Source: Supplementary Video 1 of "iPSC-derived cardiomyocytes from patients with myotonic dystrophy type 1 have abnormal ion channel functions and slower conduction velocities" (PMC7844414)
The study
The authors reprogram skin fibroblasts from a healthy man and two men with myotonic dystrophy type 1 (DM1, a CTG repeat expansion in DMPK) into iPSCs, differentiate them into cardiomyocytes, and examine RNA splicing, ion currents, action potentials and electrical propagation.

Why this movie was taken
It shows representative optical mapping of cardiomyocyte monolayers at about day 30 after differentiation, at 37 °C, paced at 1 Hz. Three panels, left to right: CTRL (healthy donor, 5 repeats), DM1-300 (patient with about 300 repeats, no cardiac abnormalities), DM1-1300 (patient with about 1300 repeats, with a pacemaker). The cells carry the voltage-sensitive dye di-4-ANEPPS, filmed with a high-speed camera; the colours are a processed display of the membrane voltage signal, but no colour key is given. The pacing site is not stated. The printed clock runs from 0.00 to 144.00 ms; many consecutive frames are repeats. No scale bar.

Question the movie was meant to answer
How does the electrical signal travel across each monolayer after a stimulus, and does this differ among the three donors?

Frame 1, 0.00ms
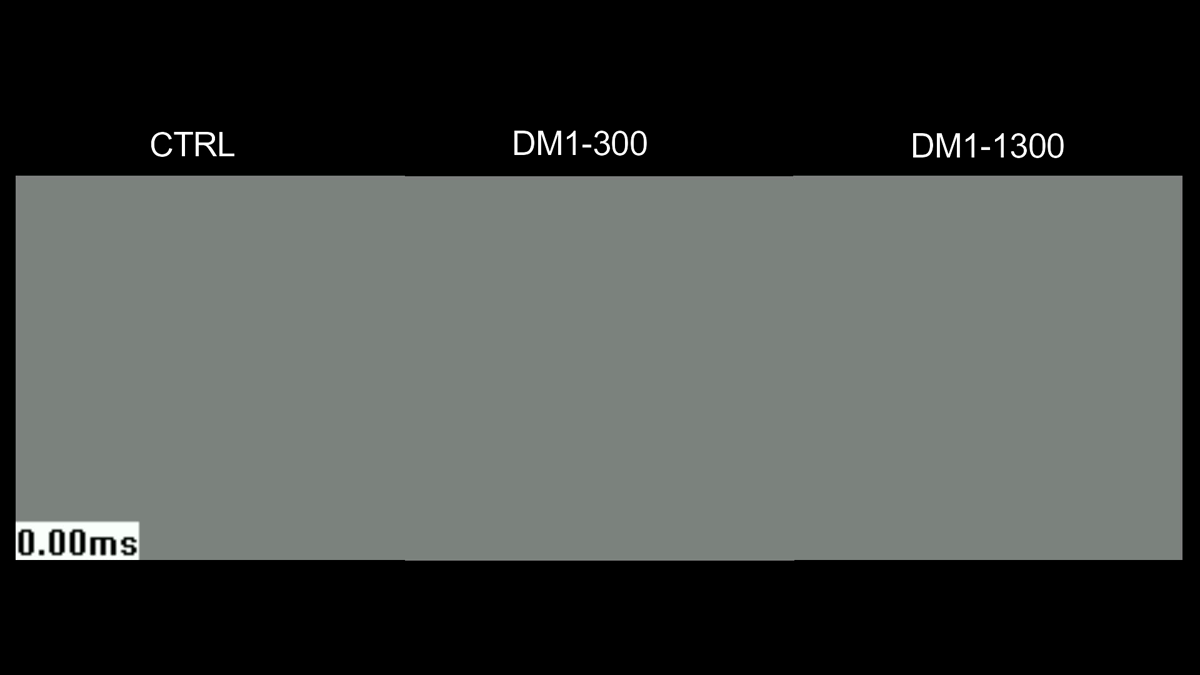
Each panel holds a sheet of iPSC-derived cardiomyocytes, about 30 days into differentiation, that should behave as an electrical network. In cardiomyocytes generally, inward rectifier K⁺ current helps hold the resting potential (often weakly in iPSC-derived cells). A stimulus that reaches threshold opens Nav1.5 channels; Na⁺ rushes in, the membrane depolarises, and current passes through connexin gap junctions to bring the next cells to threshold. Conduction speed therefore depends on Na⁺ current, cell-to-cell coupling and how continuous the sheet is. L-type Ca²⁺ current then sustains the plateau, and K⁺ currents repolarise the cells.

In DM1, expanded CUG repeats in DMPK RNA sequester MBNL splicing factors. Other work links the resulting missplicing of SCN5A, toward a fetal, less excitable Nav1.5, to slow cardiac conduction (PMC4831019). Pacing the three sheets at the same 1 Hz tests whether this delay arises in the cardiomyocytes themselves, though one donor per repeat length cannot separate repeat number from other donor differences.

At 0.00 ms no sheet reports any voltage yet. The level is perfectly uniform in all three panels and between them, without the recording noise living cells and dye would give, so this is most simply a blank reference frame. It says nothing about whether the cells are at rest or whether their resting potentials match.

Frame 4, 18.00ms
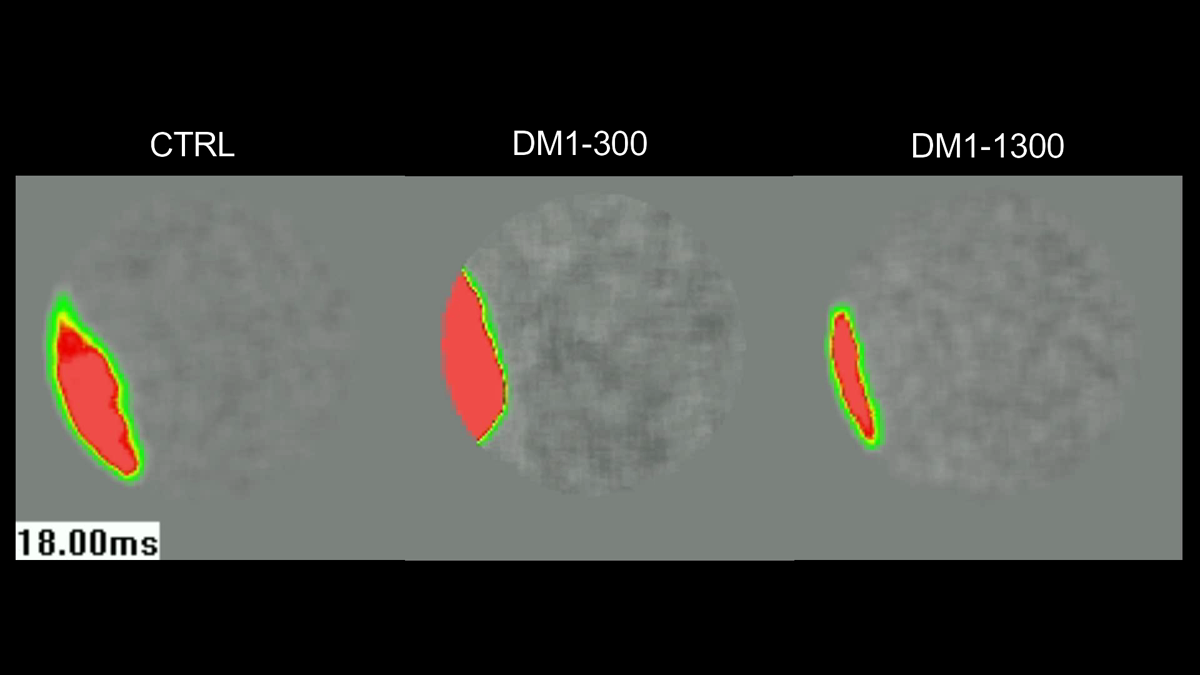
A depolarisation wave has started at one edge of each mapped area and is spreading inward, but the DM1-1300 sheet is recruiting cells most slowly. di-4-ANEPPS first reports activation by 4 ms. By 18 ms CTRL and DM1-300 have each activated about a tenth of the sheet, while DM1-1300 has only a narrow strip, about 4%, that grew mainly along the rim. Cells already activated stay depolarised, as expected when Ca²⁺ current holds the plateau after the Na⁺ upstroke, and their current is probably bringing neighbours to threshold through gap junctions.

The edge start fits pacing there, or a wave entering from outside the view. DM1-1300's lag could reflect weaker Na⁺ current, poorer coupling, or less effective capture at the stimulus. DM1-300's earlier strong signal is not proof of faster conduction, since its sharper border suggests different smoothing.

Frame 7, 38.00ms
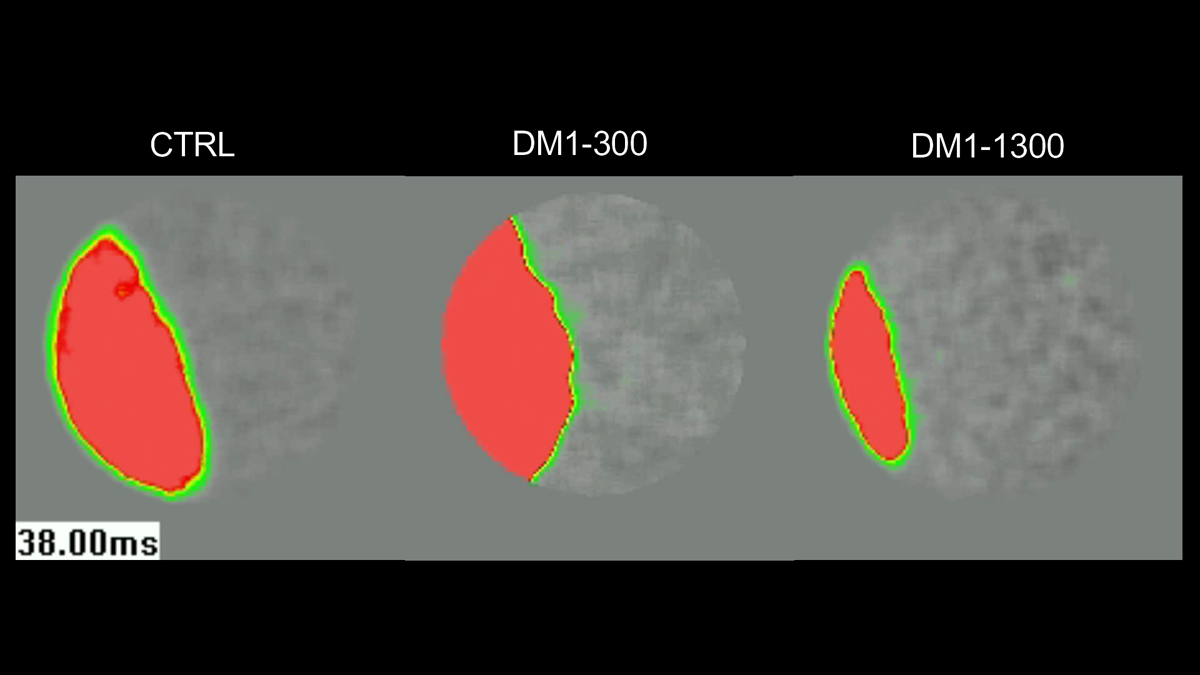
The wave keeps moving by cell-to-cell recruitment in all three sheets, and DM1-1300 still conducts more slowly well after the stimulus. From 18 to 38 ms the fronts of CTRL and DM1-300 each advance nearly a quarter of the mapped diameter, while DM1-1300 advances roughly an eighth. Unless magnification differs, its lag is therefore growing, which weakens poor capture as the sole explanation. CTRL has already cancelled DM1-300's early start: their fronts are about level along the direction of travel, and CTRL has excited slightly more of its sheet (about 37% against 32%), with DM1-1300 at 13%.

Each front remains continuous, with no lasting block, so in DM1-1300 newly depolarised cells still supply enough current to excite their neighbours, only with more delay. Weaker Na⁺ current would slow each cell's upstroke, and poorer gap-junction coupling would slow current transfer; this map cannot distinguish them. No activated region has recovered, as expected when the plateau far outlasts the 20 ms interval.

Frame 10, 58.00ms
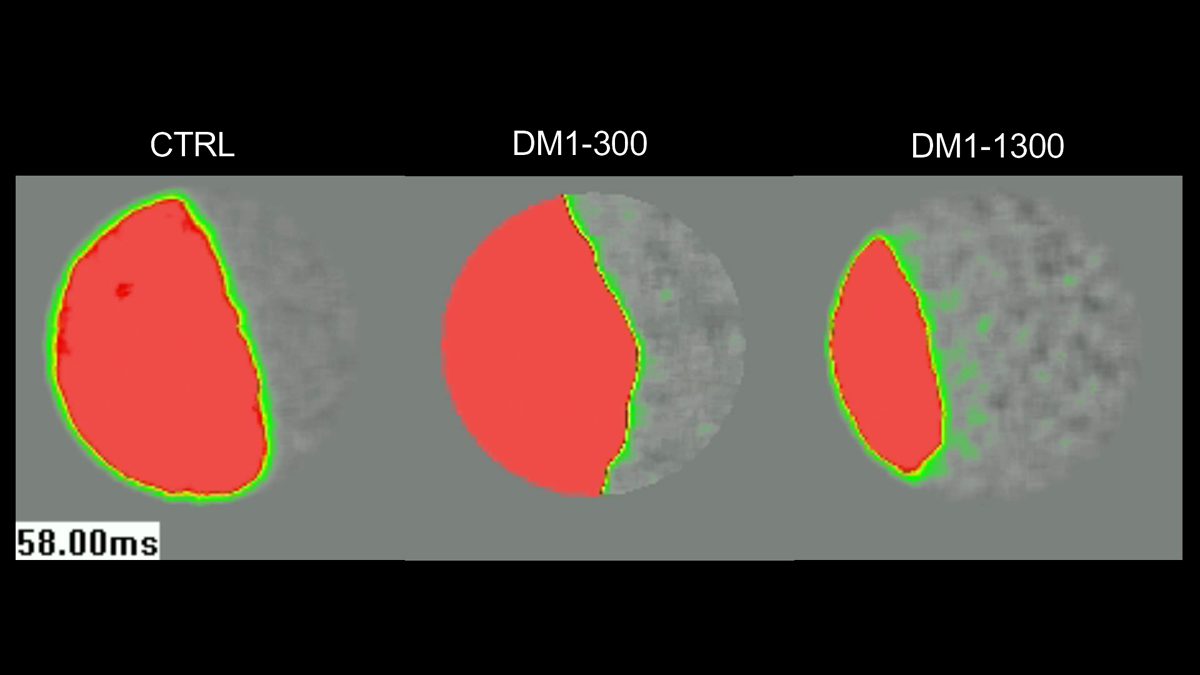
DM1-1300 keeps conducting at a steady but reduced pace, which points to a deficit across the sheet rather than a weak start. From 38 to 58 ms its front again advances only about an eighth of the mapped diameter, while CTRL and DM1-300 cover a fifth to a quarter. CTRL and DM1-300 have each crossed about two thirds of their width and DM1-1300 only a third.

In a uniform cable, speed scales with the square root of coupling (PMC3695374), so to explain this interval lost coupling alone would need to be large, about threefold. Weaker Na⁺ current, alone or combined with it, remains a plausible cause.

Faint patches of partial signal now appear ahead of DM1-1300's front, densest close to it, but never become separate wavefronts. From 50 ms many recur in the same places, so they are not purely random noise: current or blurred signal spreading from the front could raise the nearest ones, while fixed dye unevenness with baseline drift could add the rest. CTRL shows none, and the few specks in DM1-300 flicker. In CTRL, a small fixed low-signal spot does not hold back the wave, so excitation passes around or through it. No activated cells visibly repolarise.

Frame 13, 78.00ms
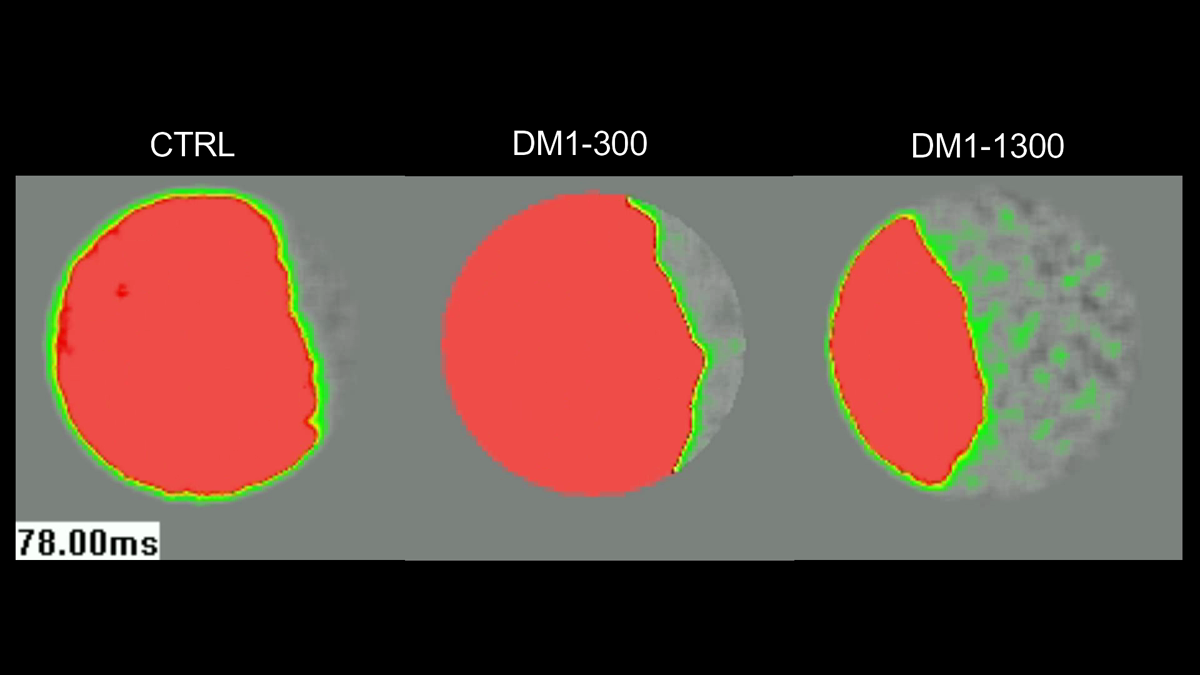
The wave is close to finishing its crossing in CTRL and DM1-300, while DM1-1300 has excited only about half its width, still by continuous recruitment. From 58 to 78 ms the DM1-1300 front advances about a seventh of the mapped diameter, against nearly a fifth in both CTRL and DM1-300. DM1-1300 therefore remains slower, but the gap to CTRL has narrowed, chiefly because CTRL conducts more slowly toward its far side while DM1-1300 quickens slightly. A smaller loss of coupling, about twofold, could explain this interval. DM1-300 keeps pace with CTRL, so having DM1 does not by itself predict slow conduction here.

Patches of partial signal multiply across DM1-1300's unexcited region and hold their positions. They are densest beside the front, yet beyond that they are about equally common near and far. Local current from the front should fade with distance, so it cannot account for the distant ones; baseline drift over an uneven dye signal is the likelier cause there, and slow spontaneous depolarisation is possible. None becomes a new wavefront, and activated cells remain depolarised in all three sheets.

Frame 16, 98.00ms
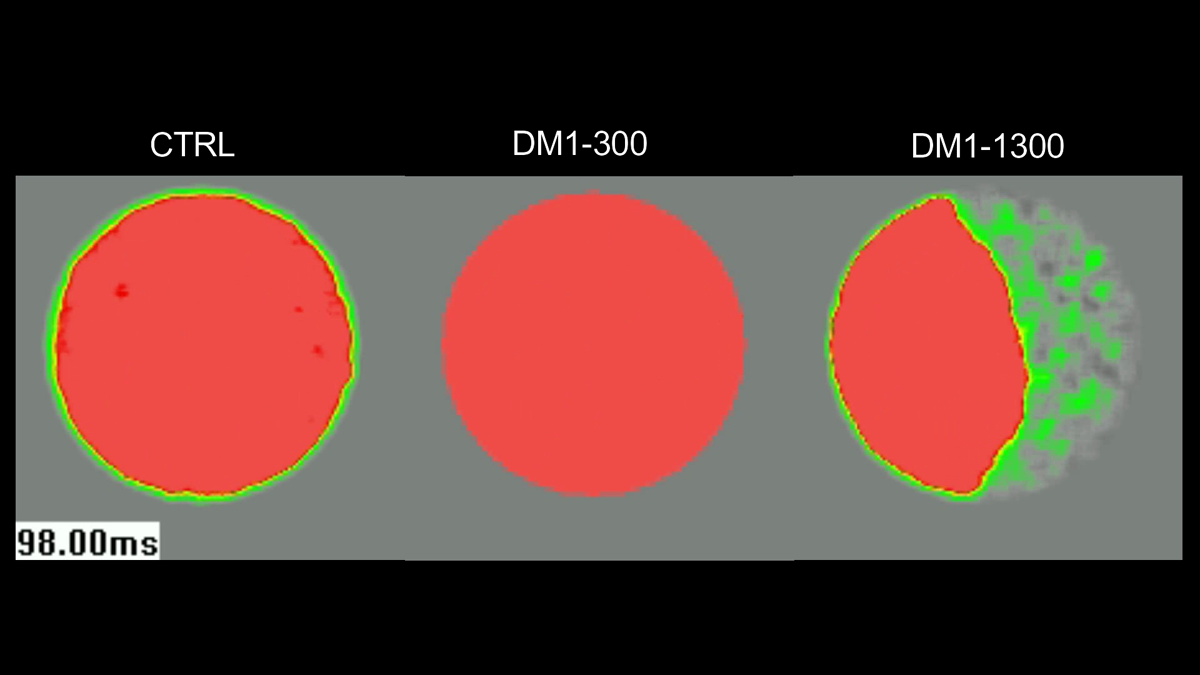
CTRL and DM1-300 have now excited their whole mapped areas, while DM1-1300 has recruited only about two thirds of its width. At 90 ms each of the first two sheets still had a thin unexcited rim, and by 98 ms both rims have fired. CTRL's wave slows further over this last stretch. The DM1-1300 front again advances about a seventh of the diameter, with no block or sudden jump, so slow cell-to-cell conduction explains its lag better than a late start. At this pace its last third would need nearly 50 ms more.

The patches ahead of that front stay in place and strengthen until they cover about half of the distant unexcited area. Baseline drift over an uneven dye signal, or patchy slow depolarisation, could do this; neither has launched a separate wave.

The first-activated cells still read as depolarised after some 90 ms, consistent with a plateau that keeps most Na⁺ channels inactivated and blocks backward re-excitation, although a saturated display would hide early repolarisation.

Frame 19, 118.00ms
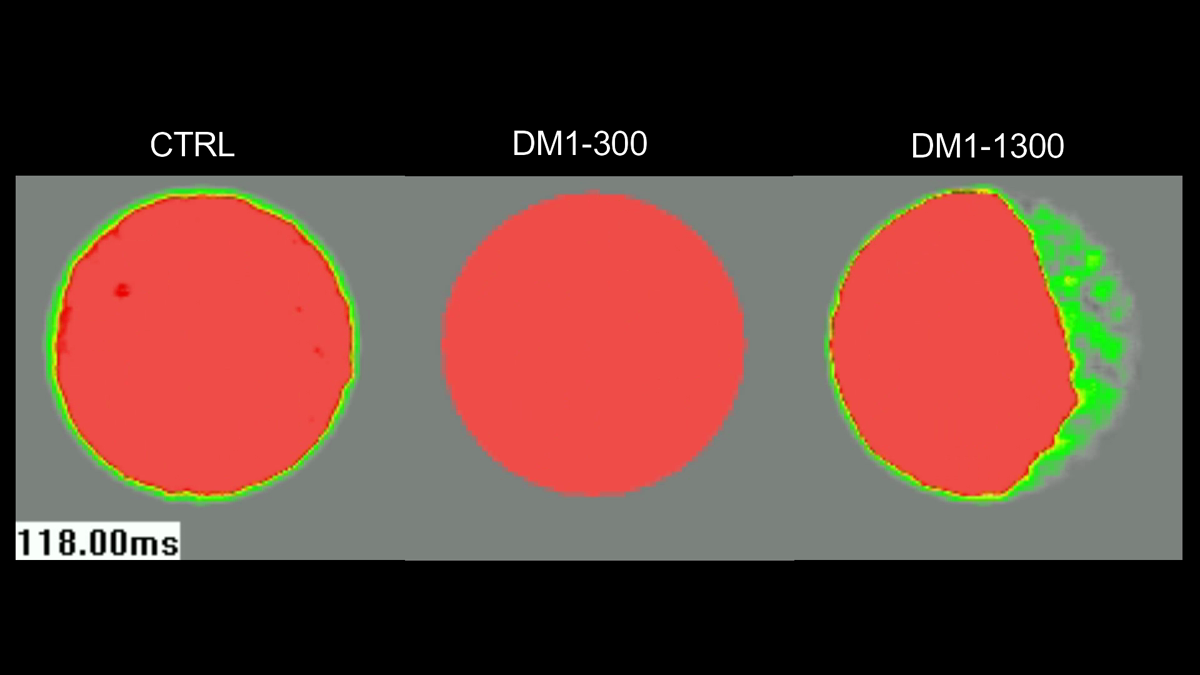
The DM1-1300 sheet is still conducting after the other two have fully activated. From 98 to 118 ms its front advances about a seventh of the mapped diameter overall, much as before, and slightly more where its lower part leads, leaving roughly a fifth unexcited. The whole front moves, so cell recruitment is uneven but shows no block.

The patches ahead of the front strengthen and partly merge, and the front absorbs the nearest ones. With so little sheet left, current spreading electrotonically from excited cells could now add to this signal, as could spatial smoothing of the map. Those near the far rim brighten in place without launching waves, so baseline drift or patchy slow depolarisation remains possible there.

CTRL and DM1-300 stay depolarised, and the earliest DM1-1300 cells still do after about 110 ms. Slow conduction shortens the wave's electrical length and can favour re-entry, but here that length still exceeds the mapped width, leaving no visibly recovered tissue behind the front to re-excite.

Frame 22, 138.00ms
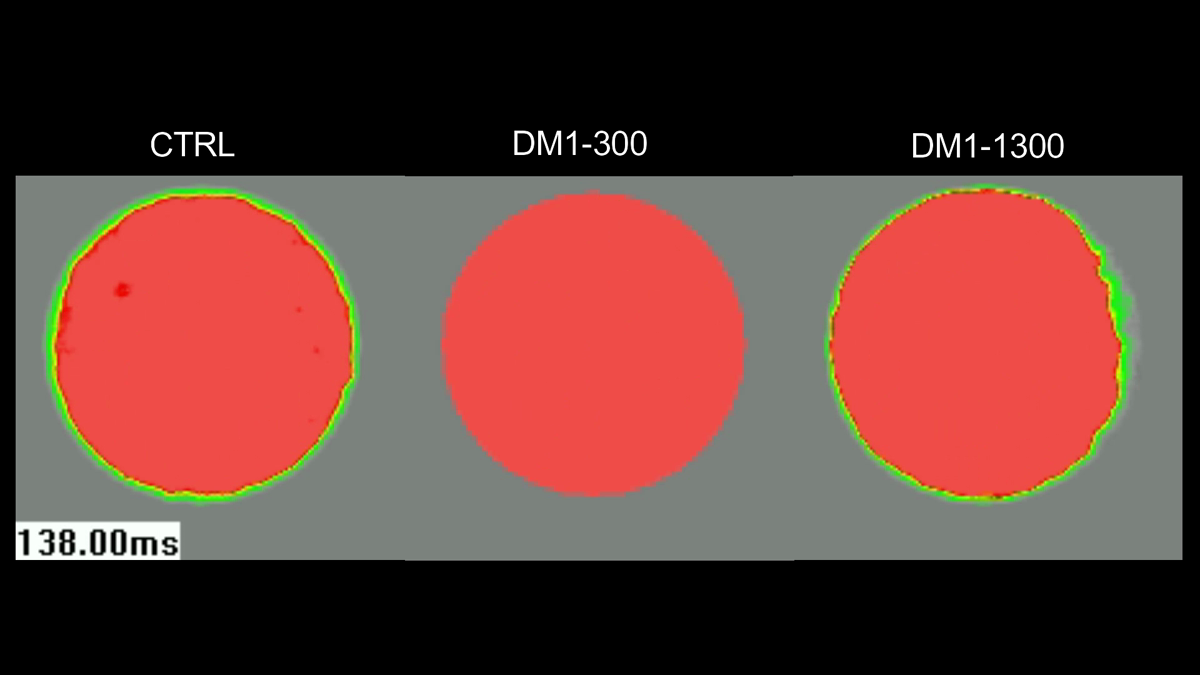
DM1-1300 has now almost finished activating, and cell-to-cell recruitment has carried the wave across without block. From 118 to 138 ms its front advances about a sixth of the mapped diameter, a little faster than before. A thin strip of unexcited cells remains on the far side, deepest in its upper part and absent lower down, so it is not simply the even border seen around CTRL.

The front becomes scalloped: by 124 ms it juts forward where a strengthened patch stood, then neighbouring cells largely catch up. Cells with raised signal beforehand do fire a few milliseconds earlier than their neighbours. Partly depolarised cells could reach threshold sooner, but uneven dye signal crossing the display threshold earlier would look the same. The remaining patches join the front without launching waves.

DM1-1300 has needed close to 140 ms against just under 100 ms in the others, about 65–70% of their average speed if magnification matches. By cable scaling, coupling reduced to about half or slightly less could suffice; reduced Na⁺ current remains equally possible. None of the sheets visibly repolarises.

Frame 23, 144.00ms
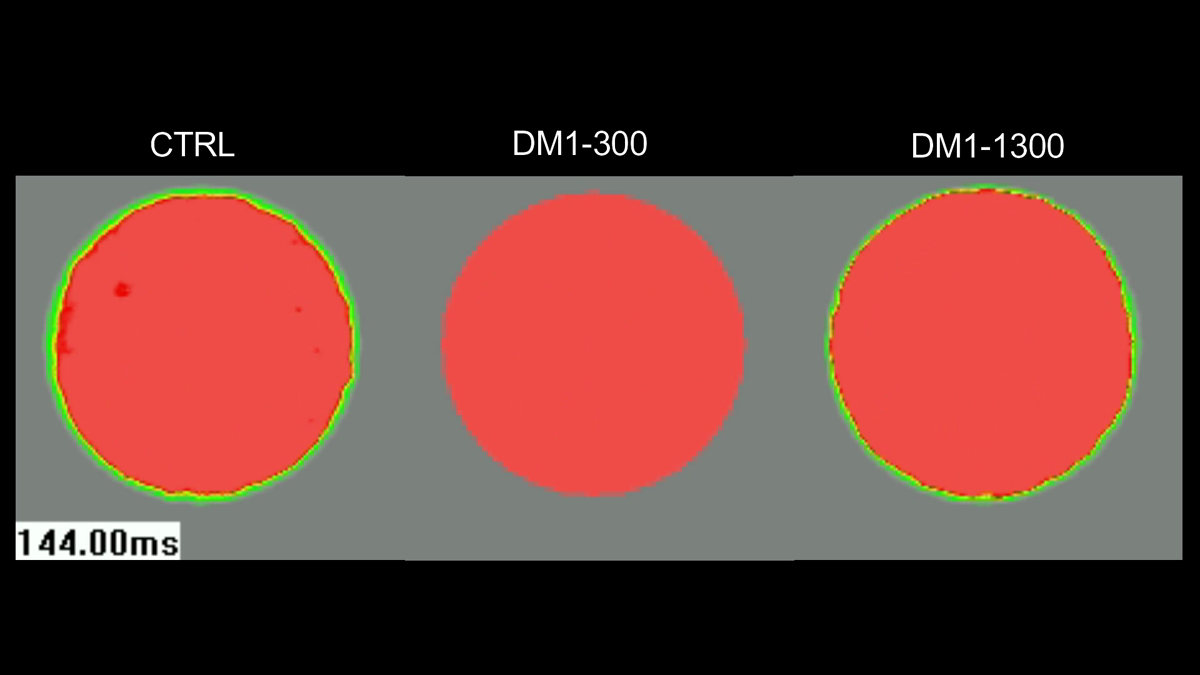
The last DM1-1300 cells at the far side fire between 138 and 144 ms, so the wave has now crossed all three sheets, with DM1-1300 finishing about 45 ms after the others. The scalloped front evens out as the lagging cells, mostly in its upper part, catch up, and the remaining border is thin and even all round.

All three sheets still read as depolarised, so the movie ends before visible repolarisation and cannot compare action potential durations.

Across this single wave, DM1-1300 conducted slowly but without block, while DM1-300 kept up with CTRL. That fits the two patients' clinical difference and places at least part of the delay in the cardiomyocyte sheet. Reduced Na⁺ current, poorer coupling or sheet structure could each explain it. Cardiomyocytes from two other patients with long expansions showed lower Na⁺ current, two- to threefold less connexin 43 and slower conduction (PMC10544896), so the causes may act together. One recording per donor cannot establish repeat length as the cause.

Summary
Each sheet of iPSC-derived cardiomyocytes conducts a single wave of excitation. In cardiomyocytes generally, Na⁺ current through Nav1.5 drives the upstroke, gap junctions pass current to resting neighbours, and Ca²⁺ current sustains the plateau. Here di-4-ANEPPS reports the first activation by 4 ms, at one edge of each mapped area; the 0.00 ms frame is a blank reference.

By 38 ms CTRL and DM1-300 have excited about a third of their sheets, DM1-1300 only about 13%. By 78 ms the first two have nearly finished, but DM1-1300 has excited only about half its width. CTRL and DM1-300 finish between 90 and 98 ms. DM1-1300 still has about a fifth of its width unexcited at 118 ms and finishes between 138 and 144 ms.

All three waves advance by continuous recruitment without lasting block. No sheet visibly repolarises by 144 ms, as expected during a plateau, although a saturated display could hide early recovery.

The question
The signal crosses each sheet as one continuous wave from an edge, and it differs among donors: DM1-1300 takes about 45 ms longer and conducts at roughly 65–70% of the others' average speed if magnification matches, while DM1-300 keeps up with CTRL. The 38 and 78 ms frames show the lag growing, and 118 ms shows DM1-1300 still conducting after both others have finished; 144 ms shows full activation. The first fully activated cells in DM1-1300 trail CTRL by only several milliseconds, so most of the lag builds up during travel and late capture alone cannot explain it.

The movie answers the question clearly for these recordings, but only partly for the donors: it shows one wave per sheet, without a scale bar or stated pacing site. It does not identify the mechanism or establish repeat length as the cause.

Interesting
First, patches of partial signal hold their places and strengthen ahead of the DM1-1300 front (58, 78 and 118 ms) without launching waves; CTRL shows none. Patches cluster near the front at first, but by 78 ms are also common far from it. They could be slowly depolarising cells, but baseline drift over uneven dye is at least as likely; confidence is low. Unprocessed single-pixel traces, ratiometric dye imaging and microelectrode recordings would distinguish these.

Second, the DM1-1300 front speeds up, from about an eighth to nearly a sixth of the diameter per 20 ms, while the CTRL front slows from about a quarter to a sixth; DM1-300 changes little. A strip-like early wave may lose current to surrounding resting cells and then accelerate as its front broadens, but CTRL also starts as a strip and is fastest early. The rising signal ahead of the DM1-1300 front may instead bring threshold crossing earlier, because cells with raised signal fire a few milliseconds before their neighbours. Local differences in cell density or coupling could also act. Confidence in the causes is low; mapping maximum upstroke times with point and line pacing from opposite edges would test them.

Third, DM1-300 conducts like CTRL despite its expansion. Its cardiomyocytes may retain enough free MBNL, but this is a guess, and SCN5A isoform choice may matter less here than in adult heart: control iPSC-derived cardiomyocytes elsewhere carried only about 11% adult isoform, while cells from two other patients with long expansions carried about 1% and also had less Na⁺ current and connexin 43 (PMC10544896). Measure RNA foci, splicing, Na⁺ current and connexin 43 across several clones, with repeat-corrected isogenic controls.

